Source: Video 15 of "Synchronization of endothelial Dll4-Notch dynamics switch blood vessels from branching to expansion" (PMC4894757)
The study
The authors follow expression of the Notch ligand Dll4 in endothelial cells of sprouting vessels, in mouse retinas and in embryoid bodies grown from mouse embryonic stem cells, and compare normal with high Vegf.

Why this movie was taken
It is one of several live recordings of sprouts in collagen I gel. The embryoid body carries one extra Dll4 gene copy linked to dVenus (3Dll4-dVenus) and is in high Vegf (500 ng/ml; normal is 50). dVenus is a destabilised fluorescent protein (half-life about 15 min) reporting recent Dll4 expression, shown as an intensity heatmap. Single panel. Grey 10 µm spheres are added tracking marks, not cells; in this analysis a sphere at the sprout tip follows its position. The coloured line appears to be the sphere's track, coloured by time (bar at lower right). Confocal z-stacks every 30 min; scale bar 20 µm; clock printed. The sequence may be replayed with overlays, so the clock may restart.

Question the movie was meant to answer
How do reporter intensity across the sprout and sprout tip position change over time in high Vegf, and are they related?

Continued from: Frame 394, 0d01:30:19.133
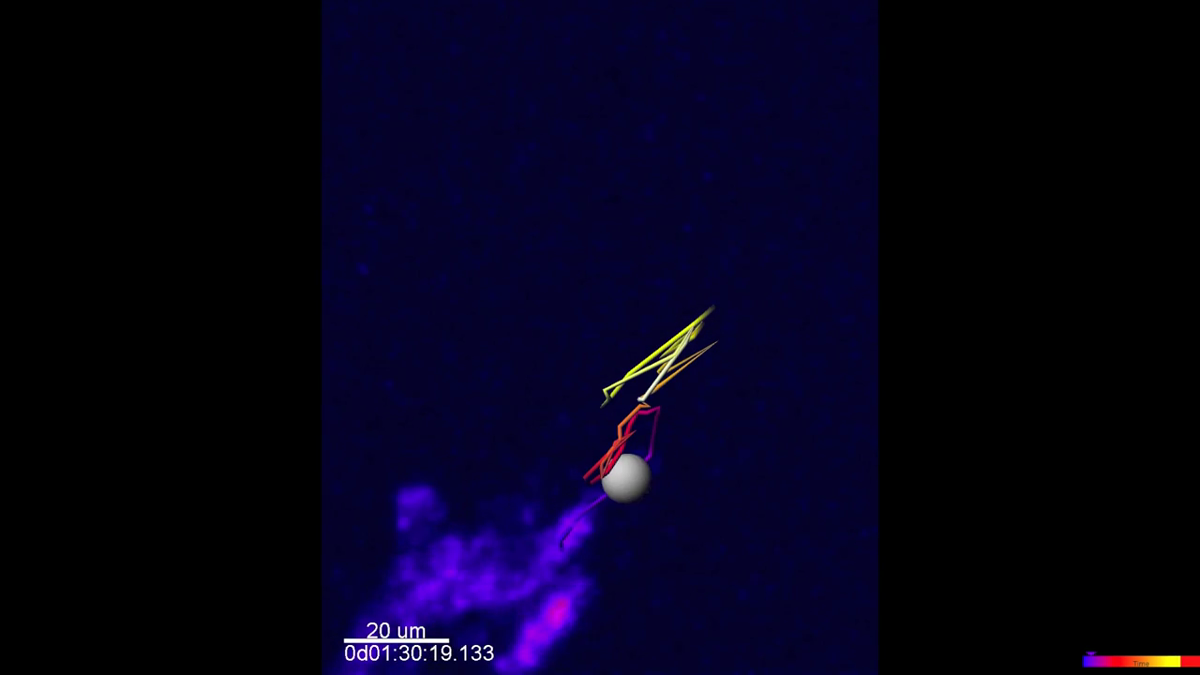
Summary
Vegf normally raises endothelial Dll4, which activates Notch in neighbours and lowers their Vegf response. In earlier simulations, very high Vegf made all cells oscillate together instead of diverging (PMC2762315).

Here, the sprout explores collagen by repeated reach and recoil. Its tip gains about 27 µm by 2.5 h, stalls by 4 h and falls back to 13 µm by 6.5–7 h. It recovers, slips again by 9 h, jumps about 18 µm between 12 and 13 h, and partly recoils by 14 h as the sprout narrows. Long reaches at 16 and 19.5 h are mostly lost by 17.5 and 20.5 h, leaving the tip about 32 µm beyond its start. About three quarters of all forward movement is undone. Cell bodies lag behind and retain some ground, so much of the movement is probably protrusion and stretching.

Dll4 reporter is low for 4–5 h, then rises along the whole sprout and stays high to about 13 h. Followers dim from 13 to 16 h, brighten near 17.5 h and dim again by 19.5 h, but the leader falls later and less, and recovers earlier. At 21 h front and rear converge by opposite changes.

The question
The movie answers partly. dVenus changes over hours: one slow rise is shared along the sprout, while later swings are staggered between leader and followers. Places 15 µm or more apart do not change together from one half hour to the next. Tip position reverses repeatedly, without a consistent relation to the leader's peak dVenus. The sprout's average brightness tends weakly to rise as the tip recoils and fall as it reaches, but a thin, dim process and a shortening body could produce this alone. At 5–7 h dVenus rises during recoil, yet stays up during regrowth; at 19–19.5 h reach coincides with a bright front. Unmarked frames, such as 0 and 20 h, show dVenus best, because spheres hide the tip in replays. In the study's companion recordings, another high-Vegf sprout also undoes about half its advance, while two normal-Vegf sprouts undo about 1% and 30%; this suggests more reversal in high Vegf, but the sample is too small to settle it. Cell outlines are missing, so weak or delayed coupling between single cells cannot be excluded.

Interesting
1. The sprout may ratchet, imperfectly: its retreats stop at about 13–15 µm before 10 h and at 27–41 µm after 13 h, although the outermost hold is lost by 17.5 h and later reaches add little final ground. Adhesions or incoming cell bodies could hold it. Confidence is moderate to low; image membrane, nuclei and adhesions every few minutes, then inhibit actomyosin.

2. The brightest dVenus often lies behind the tip, as at 0–1.5 h and 20 h. Dll4-high followers could explain this early, but later a thin process may simply be too small to look bright beside its own cell body. The pattern is fairly certain, the cause is not; use a nuclear reporter and mosaic membrane labels.

3. Neighbouring sprouts extend along similar axes but fluctuate on different schedules: from 13 to 15 h one brightens at its front while the other dims. Shared matrix alignment with locally set Notch timing is possible. Confidence is low with two sprouts; image collagen fibres, quantify many sprout pairs and inhibit Notch.

